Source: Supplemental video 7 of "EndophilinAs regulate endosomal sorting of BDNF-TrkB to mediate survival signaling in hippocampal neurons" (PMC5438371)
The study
The authors ask whether EndophilinA proteins (A1, A2, A3), known for their role in endocytosis at the plasma membrane, also have a role at endosomes, and whether the growth factor BDNF, which activates the receptor TrkB, affects this. They use mouse fibroblasts and hippocampal neurons, including cells from mice lacking all three EndophilinAs.

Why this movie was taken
It is the untreated condition of a pair of movies with and without BDNF. Mouse embryonic fibroblasts (described in the text as from EndophilinA triple knockout mice) were co-transfected with EndophilinA3-GFP (green) and Lamp1-RFP (red, marks late endosomes/lysosomes). No BDNF was given; the methods describe control cells as receiving PBS with 0.1% albumin for 30 min before imaging. Live TIRF microscopy, 100x objective, single merged two-colour panel, 29 frames. The movie legend gives 5 s per frame, but the methods give 10 s intervals over 5 min, so the timing is unsure. No clock or scale bar is visible.

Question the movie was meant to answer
Without added BDNF, how are the green and red signals distributed relative to each other, and how do they move over time?

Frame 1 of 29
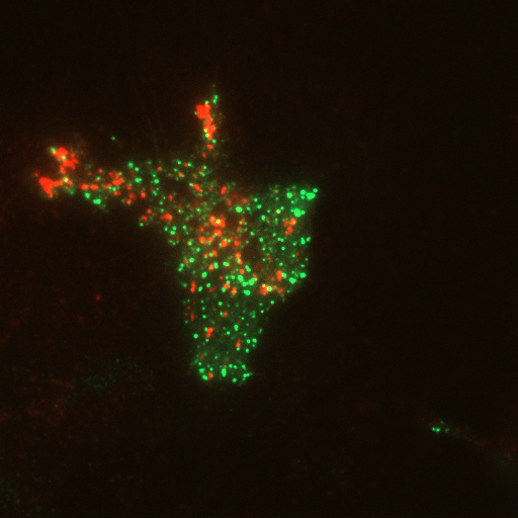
This fibroblast, described as lacking its own EndophilinAs, carries EndophilinA3-GFP as its re-supplied family member and Lamp1-RFP in the limiting membrane of late endosomes and lysosomes. EndophilinA is a cytosolic protein whose BAR domain binds and bends membrane, while its SH3 domain recruits dynamin and synaptojanin to help pinch off and uncoat endocytic vesicles. Late endosomes lie downstream, receiving cargo for degradation. The movie asks whether EndophilinA3 also associates with them when no BDNF is added to activate TrkB. TIRF reports only structures within roughly 100–200 nm of the adherent membrane, so deeper lysosomes are mostly missed.

At the start, the two proteins occupy largely separate compartments. EndophilinA3 forms many discrete puncta over a faint diffuse pool across the basal surface, and they dominate the broad lobes and their edges; these are probably endocytic sites or small carriers, though overexpression could also produce clusters. Lamp1 organelles are larger and gather in the cell's centre and, as dense masses, in two narrow extensions. Many puncta sit beside Lamp1 organelles, and a few overlap them, as in the central cluster. One frame cannot separate true association from chance crowding; shared movement would be stronger evidence.

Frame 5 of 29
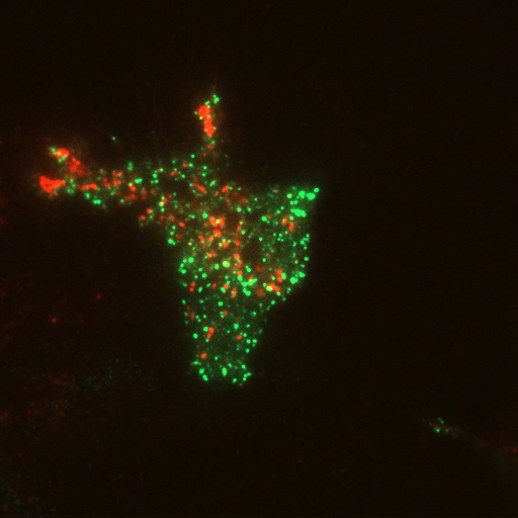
Over these four intervals (roughly 20–40 s), the Lamp1 organelles rearrange faster than the EndophilinA3 structures: about a sixth of the bright Lamp1 spots leave their places per interval, against about 3% of the bright EndophilinA3 puncta. In the centre and the side extension, Lamp1 organelles shift, stretch and regroup from frame to frame, and the mass at that extension's tip loosens toward the cell body. This is probably motor-driven transport along microtubules, although movement into or out of the TIRF layer would also make organelles appear or vanish. Near the tip of the lower lobe, one Lamp1 organelle disappears as another brightens further in; both were already present together in the preceding frames, so these are two organelles, not one taking an inward step.

Many larger EndophilinA3 puncta hold their places, especially at the lobe edges, as membrane-anchored assemblies would; smaller ones come and go. A few overlaps persist, in the central Lamp1 cluster and in the group near the lower right margin, and one central punctum gains Lamp1 signal by the end. Persistence makes purely fleeting crossings less likely there, but these pairs barely move, so sustained co-transport remains unshown.

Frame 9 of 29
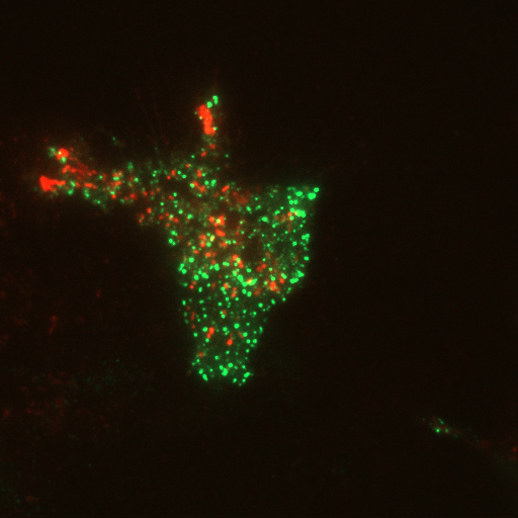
Contacts between EndophilinA3 and Lamp1 organelles now look like a mix of stable and short-lived ones. In the central cluster, an EndophilinA3 punctum stays on its Lamp1 organelle throughout, and just below it a second mixed spot becomes clearer. By contrast, at the central punctum that had gained Lamp1 signal, Lamp1 peaks one interval later and is gone two intervals after that, while the EndophilinA3 punctum stays in place and nearly as bright. A Lamp1 organelle therefore probably visited a fixed assembly and left without it. The overlap near the lower right margin also weakens, so persistence there was shorter than the last note suggested; here the EndophilinA3 spot itself fades. The lasting pairs barely move, which fits either tethering or two anchored structures lying within one blurred spot.

Lamp1 organelles remain the more mobile population. One appears in the lower lobe, brightens as a short rod, then a compact spot, and creeps toward the cell body, while a neighbour stays put; it probably arrived by microtubule transport or sank into the TIRF layer. It carries no obvious EndophilinA3. In the side extension, the Lamp1 mass draws out into strands. Most EndophilinA3 puncta at the lobe edges hold their positions.

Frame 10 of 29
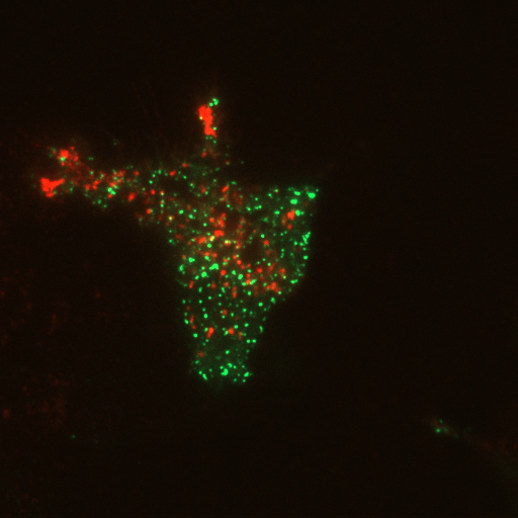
The two membrane systems appear to change abruptly here, but the recording itself is interrupted, so no rate can be read from this step. About 17% of the bright EndophilinA3 puncta and 35% of the bright Lamp1 spots leave their places, with as many new ones appearing; ordinary intervals give 2–4% and about 17%. That equals roughly five ordinary intervals of turnover, and companion movies break at the same frame, so a pause is likely. Both markers also dim together, EndophilinA3 by about 30% and Lamp1 by about 11%, as does the area outside the cell. This points to reset illumination or focus, not EndophilinA3 leaving the membrane.

Contacts with Lamp1 organelles are renewed across the break. The central EndophilinA3 punctum that looked most lasting loses its signal while its Lamp1 cluster remains, so that association was not permanent. The mixed spot just below persists, and another becomes clear beside it.

In the lower lobe, the newly arrived Lamp1 organelle is now nearer the cell body while its neighbour has stayed put, beside an EndophilinA3 punctum that was already near there. This looks like an organelle meeting a stationary assembly, not co-transport. In the side extension, the Lamp1 strands break up into separate spots.

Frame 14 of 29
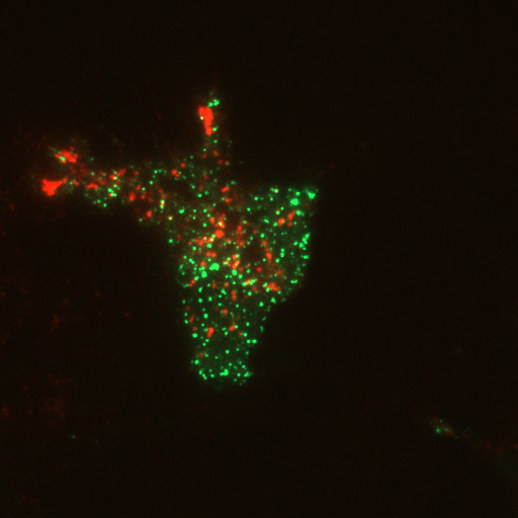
Lamp1 organelles keep changing partners among EndophilinA3 puncta, and contacts arise in two ways. Some form where an organelle reaches an assembly already in place: at the base of the side extension, a punctum that was mostly EndophilinA3 holds its position and gains clear Lamp1 signal over the last two frames, already falling in the second. Others form when EndophilinA3 builds up beside a stationary organelle: at the edge of a Lamp1 body near the lower right margin, a faint EndophilinA3 spot brightens steadily into a strong punctum. In the centre, one of the two mixed spots from the last note is lost and the other keeps its EndophilinA3 but loses Lamp1 signal, while new ones appear above the large Lamp1 organelle and in the group below it. This favours repeated encounters, perhaps tethering or cargo transfer, but crowding here makes chance overlap likely too.

Lamp1 organelles near the upper right lobe bend and separate into two bodies, either by fission or as neighbours moving apart. Others line up beside the central dark gap, possibly along a microtubule. The pair in the lower lobe has nearly stopped. Most large edge EndophilinA3 puncta persist, without clear long-range co-transport.

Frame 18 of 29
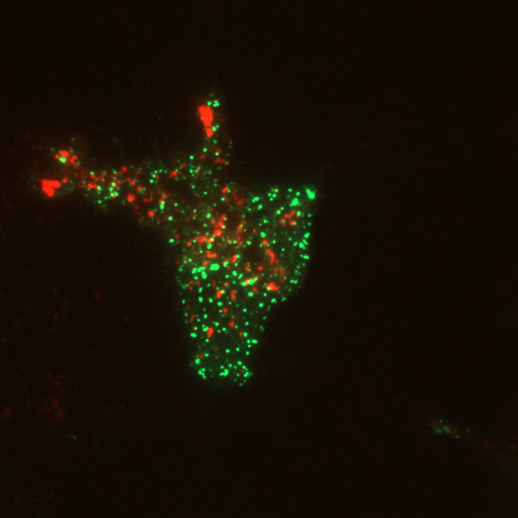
Contacts between EndophilinA3 and Lamp1 organelles now separate into brief visits and stationary pairs. At the base of the side extension, the punctum that had gained Lamp1 signal stays put; the Lamp1 signal then lies mostly just above it and weakens, leaving EndophilinA3 dominant, as in a passing encounter. By contrast, the EndophilinA3 spot at the edge of the Lamp1 body near the lower right margin stays in place and bright at every frame and overlaps that body more closely, and the mixed spots just below the large central Lamp1 organelle also remain. These pairs do not move, so tethering and an anchored assembly beneath the organelle look alike. The elongated EndophilinA3 assembly beside the margin keeps some adjoining Lamp1 signal.

Lamp1 organelles continue to move and remodel. In the lower lobe, one steps toward the cell body by more than its own width within two intervals and then drifts back, so its movement is bidirectional, as expected of opposing microtubule motors. Another becomes prominent below the centre and shifts toward the lower lobe, among EndophilinA3 puncta that barely move. Those beside the dark gap form a longer strand, and those in the upper right lobe split into smaller spots, through tubulation, fission or neighbours moving apart. Sustained co-transport is still not evident without BDNF.

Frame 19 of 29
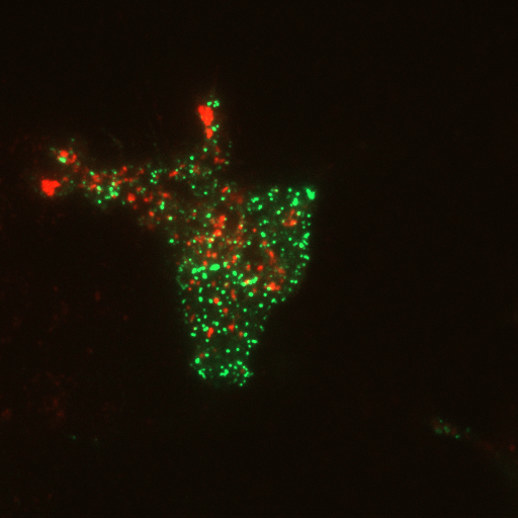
Lamp1 organelles again move while EndophilinA3 assemblies hold their positions. Below the centre, the organelle that had begun shifting toward the lower lobe takes a further step of about its own width, similar to the one before, and ends beside EndophilinA3 puncta that were already there and have not moved. This is probably microtubule-driven movement into an encounter; one interval cannot show whether it stops there or whether they bind. A second Lamp1 organelle farther along brightens and shifts slightly the same way, while its neighbours stay put, arguing against drift of the whole cell.

Elsewhere, Lamp1 organelles regroup. Those above the large central organelle gather into a more compact mass, and the strand beside the dark gap shortens. In the upper right lobe, the small spots re-form a curved structure, so the earlier separation need not have been fission. Mixed signal persists at the central cluster, at one end of the elongated EndophilinA3 assembly and on the Lamp1 body near the lower right margin, again without shared movement.

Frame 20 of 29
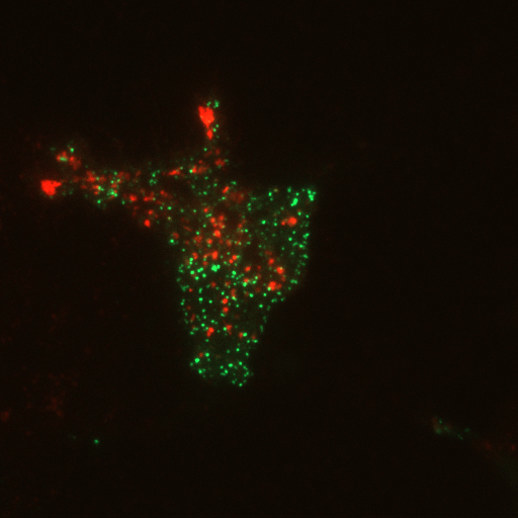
The cell again jumps ahead by several ordinary intervals, in the same way as ten frames earlier, so changes in this step cannot be timed. About 14% of the bright EndophilinA3 puncta and 38% of the bright Lamp1 spots leave their places, replaced by as many new ones. EndophilinA3 also dims by about 29% and Lamp1 by about 10%, which makes the large assemblies at the upper right corner and near the lower right margin resolve into smaller puncta. Because both markers and the background drop together, reset illumination or focus explains most of the dimming, not coat disassembly.

Below the centre, a Lamp1 organelle now lies about one organelle width to the side of where one had been, near its unmoved neighbour. Of the two EndophilinA3 puncta that had flanked it, one is gone and the other remains in place. If this is the same organelle, it left without the remaining punctum, but the break makes that identity only probable.

The EndophilinA3 spot on the Lamp1 body near the lower right margin survives the break, whereas the mixed spots below the large central Lamp1 organelle are lost and mixed signal at the elongated assembly becomes mostly adjacent spots. The curved Lamp1 structure in the upper right lobe is now one rounded body with a small neighbour, through clustering, fusion or reorientation.

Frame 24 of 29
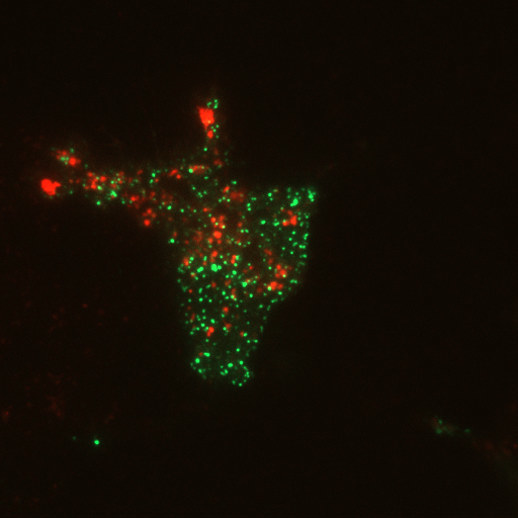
Lamp1 organelles keep stepping between EndophilinA3 assemblies. Below the centre, the upper of two neighbouring Lamp1 organelles moves toward the cell centre and by two intervals appears to join a mixed Lamp1 and EndophilinA3 group, whose Lamp1 signal then shrinks. Its lower neighbour stays put, so this is probably motor-driven movement, with possible departure from the TIRF layer afterward.

New mixed spots form in place. On the upper of the two Lamp1 bodies near the right margin, an EndophilinA3 spot becomes clear over the last two frames as that body divides into smaller spots; on the lower body, the older EndophilinA3 spot stays where it was. Two more appear in the central cluster. EndophilinA3 could be recruited to late endosomal membrane there, but it could equally lie just beneath. In the upper right lobe, the rounded Lamp1 body again separates into pieces. In the upper extension, the elongated Lamp1 mass thins at its neck until a small lower body is resolved from the larger one, by fission or by neighbours moving apart.

EndophilinA3 puncta regain only a little of the brightness lost at the break, and the bright ones largely keep their positions.

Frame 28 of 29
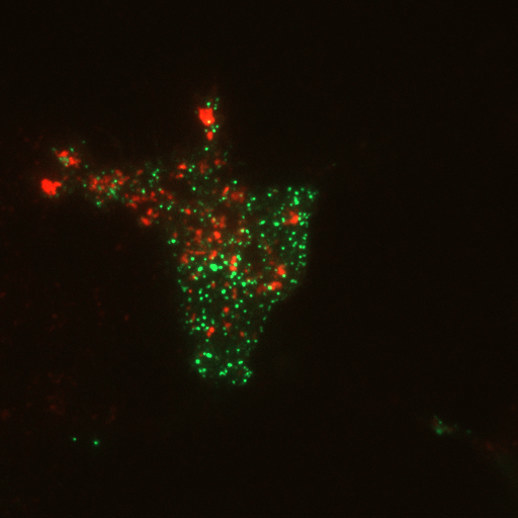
Lamp1 organelles keep rearranging among nearly fixed EndophilinA3 assemblies, and the longest contact goes on. On the lower Lamp1 body near the right margin, the EndophilinA3 spot stays in place over all four intervals, as it has since about frame 13, while the Lamp1 membrane around it changes outline. That fits tethering or a membrane subdomain, although an anchored plasma-membrane assembly beneath the organelle would look the same. In the upper extension, an EndophilinA3 spot slowly strengthens within the Lamp1 mass. In the central cluster, by contrast, one mixed spot loses its EndophilinA3 after one interval and the other fades over the last two.

To the right of the brightest EndophilinA3 assembly, Lamp1 signal builds over the last two intervals into an elongated body flanked by existing puncta, probably by organelles arriving or descending into the TIRF layer. Conversely, near the base of the upper extension, a Lamp1 rod fades and its neighbouring EndophilinA3 punctum remains, so contact does not carry that assembly away.

In the last frame, a thin Lamp1 strand appears left of centre, perhaps a tubule or aligned organelles. The upper right Lamp1 pieces draw together again, further weakening a fission reading. Clear co-transport remains absent without BDNF.

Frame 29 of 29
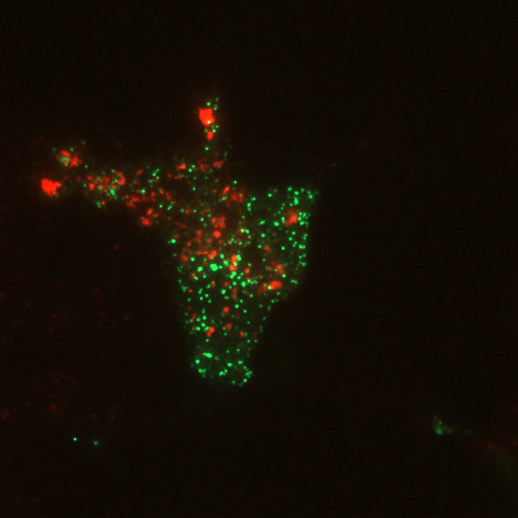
Lamp1 organelles keep remodelling in the last interval while most EndophilinA3 assemblies stay fixed, especially in the lower lobe and along the edges. In the central cluster, Lamp1 signal gathers slightly as the last trace of EndophilinA3 in its mixed spots goes, completing a loss that began earlier. Left of it, a Lamp1 spot dims as a faint oblique strand appears just below, probably by stretching or a motor-driven step. In the side extension, a Lamp1 spot becomes clear beside EndophilinA3 puncta already there.

Near the right margin, the EndophilinA3 spot remains in place on the lower Lamp1 body. On the upper body, Lamp1 fragments and dims while its EndophilinA3 spot stays put, which favours an anchored assembly there over one carried on the organelle.

Over the whole movie, EndophilinA3 and Lamp1 stay mostly separate without BDNF. About 12–17% of the brighter EndophilinA3 puncta lie on Lamp1 organelles in the first four frames and 6–9% in the last five, against about 12% expected if positions were unrelated, so most overlap needs no specific association. Many contacts are brief, a few stationary ones last ten or more intervals, and no co-transport is clear. Some EndophilinA3 may still act on late endosomes, but TIRF overlap cannot prove it, and any BDNF effect needs the paired movie.

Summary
Two largely separate membrane systems share the basal layer of this fibroblast. EndophilinA3 is a cytosolic, membrane-bending protein that gathers into puncta, probably at endocytic sites or small carriers. Lamp1 marks late endosomes and lysosomes, which probably move by microtubule motors. The 28 intervals would last about 140 s at 5 s per frame or 280 s at 10 s, plus unrecorded time: between frames 9 and 10 and between frames 19 and 20 the cell jumps by several ordinary intervals, as companion movies do at the same frames.

At the start, EndophilinA3 dominates the lobes, while Lamp1 concentrates in the centre and narrow extensions. Within each unbroken stretch, only about 3% of bright EndophilinA3 puncta leave their places per interval, against about 10–20% of Lamp1 spots. A Lamp1 organelle visits a fixed central punctum in frames 5–7 and is gone by frame 8. Through frames 14–19, Lamp1 organelles step between nearly fixed assemblies, one of them forward and back in the lower lobe. The dimming at frames 10 and 20 affects both markers and the background and is mainly an imaging change; EndophilinA3 recovers only slightly after frame 20. From about frame 13 to the end, one EndophilinA3 spot remains at the edge of a Lamp1 body near the lower right margin. Many other contacts dissolve.

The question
Without added BDNF, EndophilinA3 and Lamp1 are mostly separate, often adjacent, and only locally overlapping. Of the 150 brightest EndophilinA3 puncta, 12–17% lie on Lamp1 organelles in the first four frames and 6–9% in the last five, close to or below the roughly 12% expected from unrelated positions. Lamp1 organelles shift, regroup and change outline, while many EndophilinA3 puncta hold position or turn over in place. Frames 5–8 show a brief encounter without co-transport; frames 13–29 show the longest stationary contact.

The movie answers the question partly. Distribution is clear, but coarse sampling, the two breaks and crowding prevent reliable tracking of small puncta, the frame interval is uncertain, and TIRF overlap cannot prove binding. It shows one cell. The same overlap measure is far higher in the paired BDNF cell (77–91%), but also in an untreated EndophilinA3 cell with Rab7 (about 95%), so differences in cell, marker or expression could contribute and this pair alone does not establish BDNF's effect.

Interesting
1. The site of the brightest central EndophilinA3 assembly holds a bright punctum in every frame and strengthens up to about frame 15, so it lasts at least 140 s. In other cells, N-BAR proteins including endophilin2 are rapidly discarded after scission at clathrin-coated sites [PMC3062526], and clathrin-independent endophilin clusters without receptor activation last about 5–15 s [PMC8065113]. It could be a long-lived endocytic platform or an overexpression cluster. Persistence at the site is fairly certain, continuity through the two breaks less so, and identity is unknown. Endogenously tagged EndophilinA3, imaged with clathrin and dynamin markers and photobleached, would test this.

2. Lamp1 masses at the extension tips change shape. The one at the side extension's tip becomes smaller and rounder, mostly by frame 10; the elongated one in the upper extension shrinks, thins at a neck and is resolved as two bodies by frame 24. They could be clustering, dividing, or losing organelles to the cell body. EndophilinA3 puncta at the upper tip hold position, so retraction of that extension is not evident. The mechanism is uncertain. A membrane marker, microtubule disruption and confocal stacks would help.

3. EndophilinA3 stays at the edge of the lower Lamp1 body near the right margin from about frame 13 to frame 29, and another spot strengthens within the upper extension's Lamp1 mass from about frame 22. They could mark membrane subdomains where EndophilinA3 shapes or tethers late endosomes. Confidence is low, because anchored puncta beneath would look alike, and on the neighbouring upper body the EndophilinA3 spot stays while Lamp1 dims. Correlative electron microscopy and BAR-domain mutants would discriminate.

